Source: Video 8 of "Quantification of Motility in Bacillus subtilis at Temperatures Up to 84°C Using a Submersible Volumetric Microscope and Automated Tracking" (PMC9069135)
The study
The authors submerge a digital holographic microscope in a heated water bath, film B. subtilis (type strain ATCC 6051) suspended in motility medium in a 1 mm deep chamber, and track cells to measure swimming at different temperatures.

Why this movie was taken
It is a control for non-biological motion. The cells were killed in boiling water for 30 min, washed and imaged at 28 °C. There is no stain or fluorescent marker. Each grey-level frame is an amplitude image computed from a hologram (520 nm laser) at a single focal plane; the holograms had background subtracted before reconstruction. Lateral resolution is about 1 µm. One panel, given as 260 frames at 15 frames/s (about 17 s); no clock is printed. Scale bar 20 µm.

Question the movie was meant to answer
What movement, if any, do killed cells show at this temperature, and how does it compare between objects across the field?

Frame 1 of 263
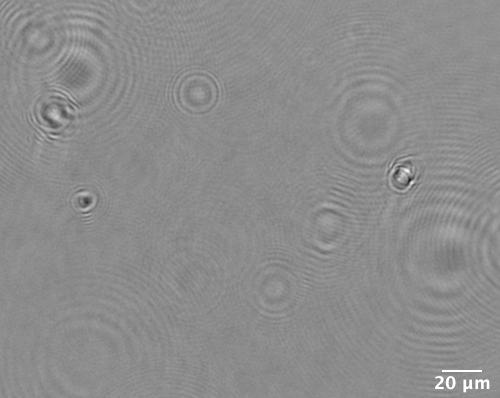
Bacillus subtilis normally swims with many flagella spread over its rod-shaped body. Ion flow across an energised membrane, driven mainly by the proton gradient, turns the motors; the filaments bundle to push the cell in runs, and tumbles reorient it. Thirty minutes of boiling should have collapsed that gradient and denatured the motor proteins, and probably damaged the filaments too. What remains is a set of micrometre-sized passive particles, open to Brownian jostling, slow settling and any flow in the warmed chamber. The control asks how much displacement these forces produce alone: diffusion should make objects wander independently, whereas flow should carry neighbours along together.

At the start, the dead material is sparse and spread through the chamber's depth. One compact dark body within tight rings lies close to the focal plane and could be a single cell or a small group. Two larger, irregular bodies with internal structure are probably clumps of boiled cells, though debris is possible. The broad, faint ring sets are diffraction patterns from objects at other depths, so their width does not give cell size. Rod outlines and flagella cannot be made out, and a single frame cannot yet reveal movement.

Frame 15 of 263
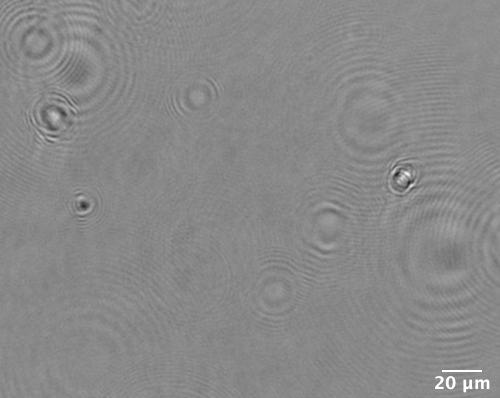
The dead cells are being carried passively, and the fluid seems to move in two directions. Over about 0.9 s the compact body moves roughly 2.4 µm, the two clumps about 1 µm and the sharper out-of-focus objects 1–2 µm, all within some 30° of one heading. Three broad, far-out-of-focus patterns, one beyond the left clump, one toward the top edge and one beyond the right clump, shift about 1.5–2 µm roughly the opposite way. The compact body creeps steadily, without a run or sharp turn. In other work B. subtilis in liquid runs at a median of about 19 µm/s (PMC7298715), some seven times faster.

Brownian motion alone could shift a single cell by about 1 µm in this time, but should barely move the clumps, so their matching direction points to slow flow. Sinking cannot carry objects both ways at once, whereas convection circulating through the chamber's depth could. The unequal speeds then probably reflect different depths. Changes in ring strength could be depth shifts or background-subtraction effects.

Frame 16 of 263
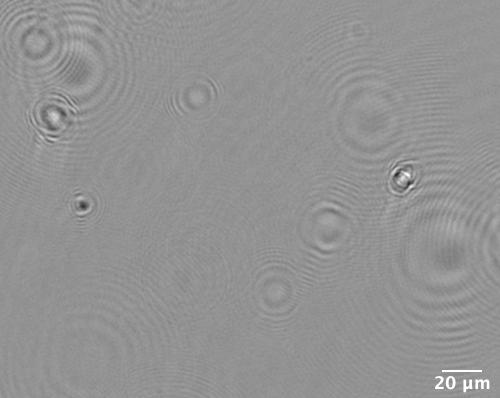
The killed cells do not visibly move over this single frame step, about 0.07 s. The compact body and both clumps stay in place to within about 0.3 µm, less than the roughly 1 µm resolution. That is what passive particles should do: the drift estimated earlier would carry the compact body only about 0.15 µm in this time, and diffusion would probably add a few tenths of a µm to a single cell. A live cell swimming at 20 µm/s would have covered more than 1 µm, so there is no sign of a burst of propulsion, although one step is too short to separate flow from Brownian jitter.

The fainter ring patterns sharpen across the field at the same moment, while their centres hold still. Because scattered objects at different depths change together, this is more likely a shift in image contrast than cells moving in depth.

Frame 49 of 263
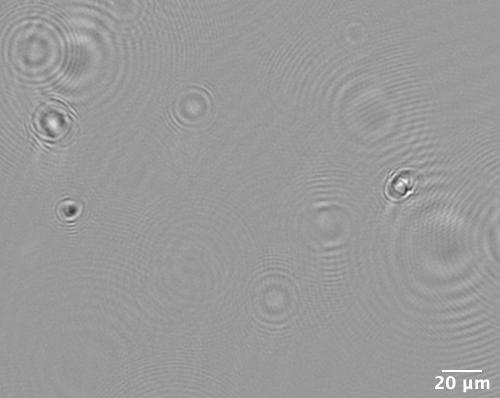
The killed cells keep drifting passively, and the two opposite streams are now plain. Over about 2.2 s the compact body travels 6–7 µm, near 3 µm/s, in small steady steps without a run or sharp turn. Diffusion would probably move a single cell only 1–2 µm in that time, so flow is the likelier carrier. The clumps move about 3 µm each and the sharper out-of-focus objects 4–5 µm, while the three broad ring patterns move 3–5 µm the opposite way.

The compact body's path also diverges by some 50° from the direction the clumps and sharper objects share. Objects at different depths probably sample different layers of a slow convective flow, perhaps with settling added. Residual swimming is unlikely after boiling, and this pace is far below normal runs.

The right-hand clump's internal pattern also changes, which could be slow passive rotation or a small depth shift.

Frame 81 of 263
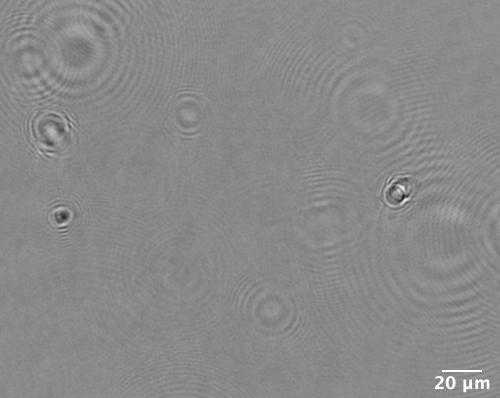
The killed cells are still being carried by a slow flow, and body size matters little to their pace. Over about 2.1 s the compact body creeps about 5 µm, the left-hand clump 4–5 µm, the right-hand clump 3–4 µm and the sharper out-of-focus objects 4–6 µm. Diffusion should slow sharply as particles grow, so similar travel by clumps and a small body points to moving fluid, not Brownian motion. Neither the steady pace, about 2.3 µm/s for the compact body, nor its nearly straight path suggests flagellar runs or tumbles.

The compact body's roughly 50° divergence has narrowed to about 30–50° depending on the neighbour compared, and one out-of-focus object takes an intermediate heading. Brownian jitter on a small body may explain part of that divergence, with sheared flow the rest. The three broad patterns keep moving the opposite way by about 2.5–4.5 µm, as the return stream of a convection cell would carry them. Beyond the left clump, a narrower ring pattern moving with the clumps fades where it slides past the counter-drifting one, probably because their fringes overlap. The left-centre object's strongest arcs begin to swing, a first hint that it is turning.

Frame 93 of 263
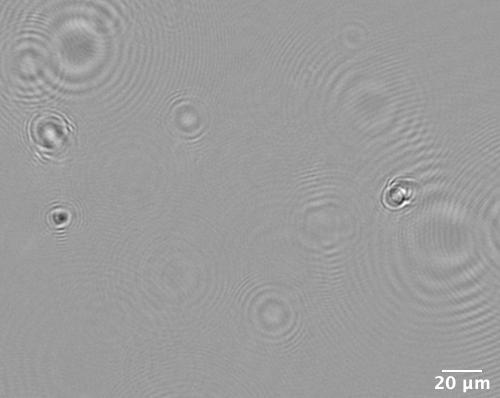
The killed cells continue their slow passive drift, and one seems to turn as it goes. Over about 0.8 s the compact body moves a little over 1 µm, the clumps roughly 1 µm each, and two out-of-focus objects about 2 µm, all in small steps with no burst of speed. The compact body is slower than its earlier 2.5 µm/s and veers to the opposite side of the shared drift from the lower out-of-focus object. Over so short a time, Brownian jitter could shift a single cell by nearly 1 µm, so these sideways differences need not mean the flow has changed.

The out-of-focus object between the left clump and the field's centre changes differently: its strongest ring arcs swing from a vertical axis to an oblique one. A rod scatters most broadly across its long axis, so this is probably a dead cell or short chain reorienting by rotational diffusion or shear. Such turning needs no flagella, although overlapping fringes could also contribute.

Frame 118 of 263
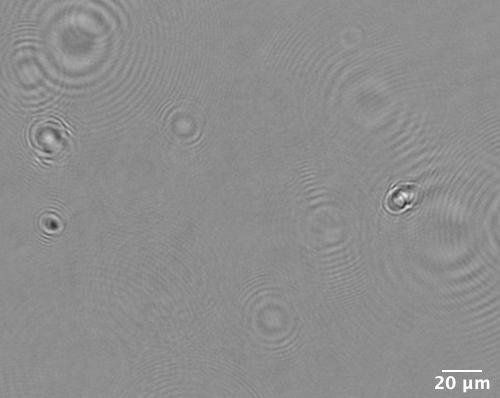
The killed cells are still carried by slow flow, and two now seem to turn as they drift. Over about 1.7 s the compact body creeps 5–6 µm in near-even steps, so it is back near 3 µm/s and its brief slowing looks like jitter. The left-centre out-of-focus object moves about 4 µm, and both clumps and the lower object about 2.5 µm, while the three broad patterns go 2–3 µm the opposite way. Headings in the main drift spread widely, with the compact body and right clump nearly at right angles. Brownian jitter should be too small to explain all of that, so sheared or locally varying flow is likely.

Turning no longer looks confined to one object. The left-centre object's strongest arcs tilt further, and the compact body's dark core lengthens along a new oblique axis, apparently turning the other way. Rotational diffusion could rotate a micrometre-scale rod tens of degrees in this time, and opposite senses would fit random turning, though shear may contribute. Flagellar tumbles are not needed. The faint central object hardly travels and its fringe axis stays near vertical, so it gives no clear sign of turning.

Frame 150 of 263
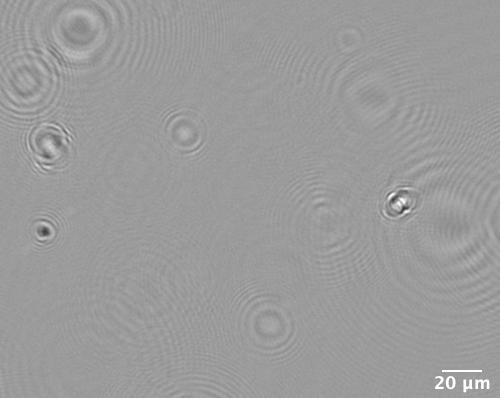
The chamber fluid carries dead material in opposing directions, as layered convection would. Over about 2.1 s both clumps, the left-centre object and the lower object share nearly one heading and travel 3–4 µm. Of the two overlapping out-of-focus objects beyond the left clump, one follows that drift by about 4 µm, while its broader-ringed neighbour moves about 4 µm the opposite way, and their ring patterns pull apart. The broad patterns toward the top edge and beyond the right clump go with this counter-stream by 2–2.5 µm. Settling cannot produce opposite motion, so counterflow at different depths is the likely cause.

The compact body creeps about 5 µm, near 2.5 µm/s, without a run or tumble. It still veers some 35–45° from the clumps, less than the near right angle before, so that wide spread was partly transient. The central object barely moves and its fringes stay weak. Background subtraction removes most of the pattern of anything that stays put, so changes in what is left there need not mean turning.

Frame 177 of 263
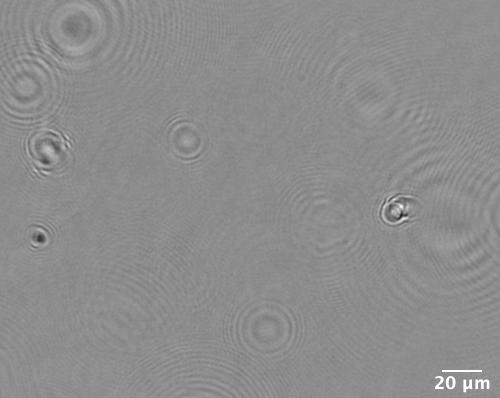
The killed cells keep drifting passively, with the clumps and sharper objects in one stream and the broad patterns in the other. Over about 1.8 s the compact body creeps about 4 µm, near 2.3 µm/s, while the clumps move about 3 µm each and the left-centre and lower objects 2.5–3.5 µm. None shows a burst or sharp turn. The compact body's divergence from the clumps shrinks from about 40° to roughly 25°, so Brownian jitter or changing local flow probably explains part of it.

The broader-ringed object beyond the left clump again moves about 3 µm against the shared drift, and the other two broad patterns about 2 µm the same way. Because this reverse motion persists through interval after interval, overlapping fringes cannot account for it; a return flow at another depth can.

The right clump's internal pattern reorganises gradually from a bright centre towards a dark-lobed ring, probably through slow passive rotation, although a change in depth could look similar.

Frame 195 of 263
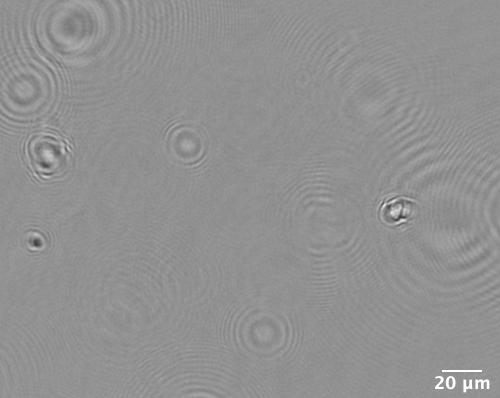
The killed cells are still carried slowly by opposing streams. Over 1.2 s the left clump, left-centre object and lower object share nearly one heading and move 2–2.5 µm, as one flow would carry them, while the three broad patterns move 1.5–2 µm the other way. The compact body creeps nearly 3 µm, at most about 35° off the main heading, but Brownian jitter near 1 µm could account for much of that angle.

The faint central object barely shifts, and its weak fringes show as bands above and below its centre. Such paired bands are what a rod lying across them should scatter, but the same near-vertical axis was there before, so this is not evidence of fresh turning. An object that stays put is also largely removed by background subtraction, which leaves a faint and unstable residue.

The right clump moves only about 1 µm while its interior reorganises into two dark lobes split by a bright band. Passive rotation, perhaps in local shear, or a depth change could do this; no run suggests working flagella.

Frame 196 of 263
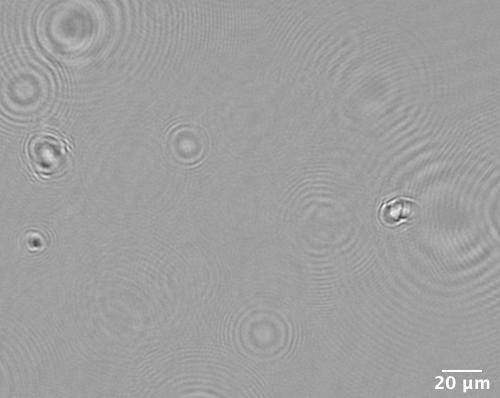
The killed cells make no visible move over this single step of about 0.07 s. The compact body, both clumps and the left-centre and lower objects hold position to within about 0.3 µm, below the resolution limit. Slow flow at 2–3 µm/s would carry them only about 0.2 µm, with Brownian jitter adding a few tenths of a µm to a single cell. A cell swimming at 20 µm/s would have gone more than 1 µm, so nothing suggests propulsion. Both clumps also keep their internal patterns, which fits their reorganisation being gradual, as passive turning or a depth change would be.

The faint central object still has banded fringes above and below its centre, but its inner rings look rounder and more complete. A rod of this size would probably turn only about 10° by diffusion in this time, and the whole background brightens in the same step. This fringe change is therefore probably contrast flicker, and such weak fringes say little about how the object is oriented.

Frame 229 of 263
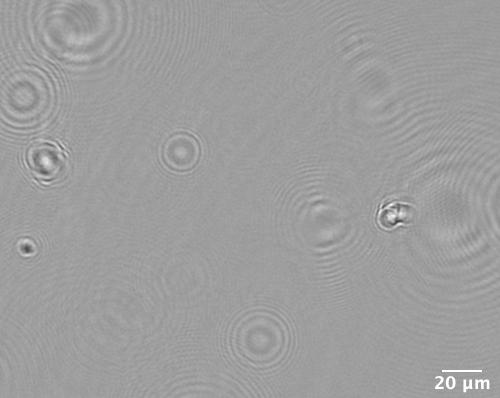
The dead cells keep riding the slow flow, and one that had been turning now looks nearly circular. Over about 2.2 s the compact body creeps about 5 µm, near 2.4 µm/s, the left-centre object 4–5 µm, the left clump and lower object 3–4 µm, and the right clump about 2.5 µm, with no burst or sharp turn. The broad patterns move about 3 µm the opposite way. The compact body again veers some 40° from the left clump, a sideways shift rather large for diffusion, so it probably rides a locally different flow.

The left-centre object's oblique arcs give way to nearly circular rings with almost the same spacing, perhaps because a rod tipped toward the light path, though a small depth change could contribute. The central object's paired bands strengthen and its centre darkens, but their axis hardly turns and the object barely travels, so much of this is probably background-subtraction residue. Near the top edge, fringes of a broad counter-drifting pattern pass over a small faint ring pattern; the bands that appear there are more likely overlap than a cell turning.

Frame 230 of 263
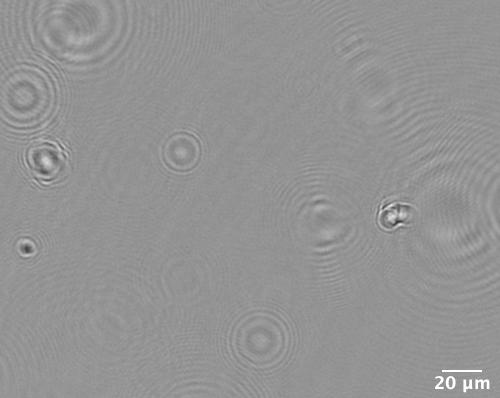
The killed cells make no visible move over this single step of about 0.07 s. The compact body, both clumps and the left-centre and lower objects stay in place to within about 0.3 µm. Flow at 2–3 µm/s would carry them only about 0.2 µm, within the Brownian jitter expected for a single cell, whereas a cell swimming at 20 µm/s would have covered more than 1 µm.

Orientation shows no jump either. The left-centre object keeps its nearly circular rings, although the whole field darkens and ring contrast shifts slightly. Its pattern therefore does not depend on one frame's contrast, which fits gradual passive turning or a small depth change. The central object also keeps its paired fringes, but what they report is uncertain for an object that hardly moves. The bands near the top edge look weaker, but with the background changing at once this is probably flicker and not a turn.

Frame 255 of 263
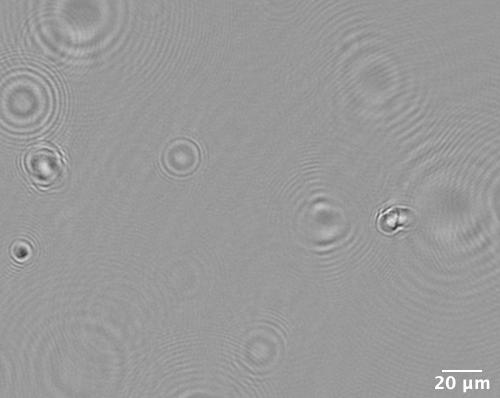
The dead cells keep drifting with the slow flow, and passive turning now shows most clearly in the lower object. Over about 1.7 s the compact body creeps a little over 3 µm, near 2 µm/s, the clumps and left-centre object 2–3 µm, and the lower object about 5 µm, without a burst or sharp turn. The broad patterns continue about 1–2 µm the opposite way. The compact body still veers some 25° from the left clump, which jitter plus a local flow difference could explain. The lower object's longer shift comes as its ring pattern changes, so part of it may be a moving pattern centre.

The lower object's nearly circular rings give way gradually to opposed oblique arcs, as expected if a rod tipped from near the light path to lie across it. Random rotational diffusion would produce this, though a depth shift or overlap with a broad pattern spreading in beside it could contribute. The broad rings near the top edge look somewhat rounder as they drift away from the small faint pattern they overlapped, so changing overlap is likelier there than turning. The left-centre object stays circular.

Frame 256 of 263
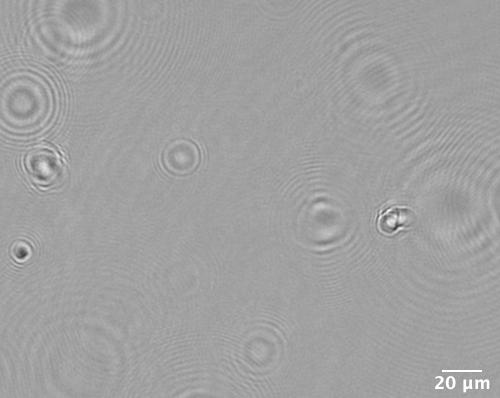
The killed cells make no visible move over this single step of about 0.07 s, as expected of particles carried only by slow flow and jitter. The compact body, both clumps and the left-centre and lower objects hold position to within about 0.3 µm, whereas a cell swimming at 20 µm/s would have covered more than 1 µm.

Orientation does not jump either. The lower object keeps its opposed oblique arcs, the left-centre object its nearly circular rings and the central object its paired bands, even though the whole background brightens. The lower object's recent change therefore does not depend on one frame's contrast, which fits slow passive turning, although a depth change remains possible. The slight difference in the compact body's dark core is no larger than this flicker, so it is not evidence of turning.

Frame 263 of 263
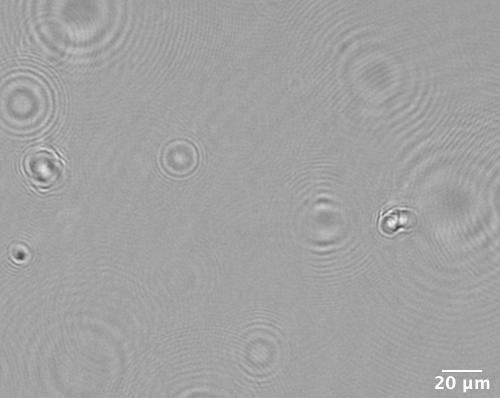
The killed cells end the recording as they began it, carried slowly without self-propulsion. Over about 0.5 s the compact body creeps about 1.3 µm, the left clump and left-centre object under 1 µm, and the right clump barely moves. At 2–3 µm/s, slow flow plus Brownian jitter covers these steps, whereas a cell swimming at 20 µm/s would have gone about 9 µm.

The lower object is probably still turning: its oblique arcs swing toward fringes stacked above and below its centre, by perhaps 20–30°. Rotational diffusion could plausibly turn a single rod that far in this time. The central object keeps its paired bands and its place.

Across the movie, dead material drifts at 1–3 µm/s in two nearly opposite streams, with clumps often nearly keeping pace with smaller bodies, and a few objects reorient as they go. Live-cell tracking must therefore discount slow drift that differs with depth, as well as passive turning.

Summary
Live *B. subtilis* swims by bundling flagella turned by ion-driven motors. Boiling should have abolished that drive, leaving passive particles open to flow, Brownian motion and settling. No object here runs or tumbles over about 17.5 s. The compact body creeps about 43 µm (2.4 µm/s), the left and right clumps about 27 and 23 µm, and the left-centre and lower objects about 33 µm. These last four share nearly one heading; the compact body travels just under 40° off the left clump's.

Three broad, far-out-of-focus patterns move 24–29 µm nearly the opposite way, steadily from the first second to the last, while the central object shifts only 2–3 µm. Slow convection probably circulates the chamber. Two objects also seem to turn: the left-centre object from about 4–8 s, before its rings become circular after 13 s, and the lower object after 15 s.

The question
Killed cells and clumps show slow, steady drift plus probable passive turning, but no visible swimming. Most clearly tracked objects move at 1.3–2.4 µm/s, well below the median of about 19 µm/s reported for *B. subtilis* in liquid (PMC7298715). With its average drift removed, the compact body's mean squared displacement grows in proportion to time up to 2 s, as Brownian motion does, with a diffusion coefficient near 0.13 µm²/s. That is below the 0.45 µm²/s measured for 1 µm cocci by holography (PMC8401815), so it is probably a chain or small group. Movement differs across the field: sharper objects drift together, the compact body veers sideways, broad patterns drift oppositely and the central object nearly stays. Frames 1, 81, 177, 229 and 263 show this; the single steps (16, 196, 230, 256) show no bursts.

The movie answers clearly that motion is slow and lacks runs, but only partly what causes it. One focal plane gives only rough depths, few objects are trackable, and background subtraction removes anything truly stuck.

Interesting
1. Opposite drift of broad and sharper patterns (frames 1, 81, 177, 263) probably means convection layers at different depths. Ring spacing would put the sharper rings roughly 80–140 µm from the focal plane and the broad ones 300–600 µm. Bright centres in the first group and dark centres in the second suggest opposite sides of the plane. I am fairly sure of the motion, less sure of the depths. Reconstructing every depth and adding tracer beads would test it.

2. The compact body's sideways excess over the left clump reaches about 25 µm, whereas diffusion at the rate measured here would give about 3 µm. I am fairly sure jitter cannot explain this; local flow is likelier than residual propulsion. Beads beside killed cells, or killed flagella-less mutants, should drift alike if flow is responsible.

3. The central object barely travels, and its fringes start bright-centred, almost vanish mid-movie and return dark-centred, while their axis hardly turns. That is what subtracting a time-averaged background would leave of a nearly stationary object, so I doubt it is turning. It may sit on a surface or, as its ring spacing allows, near a zero-flow level between the streams. A background taken from another recording would separate these.

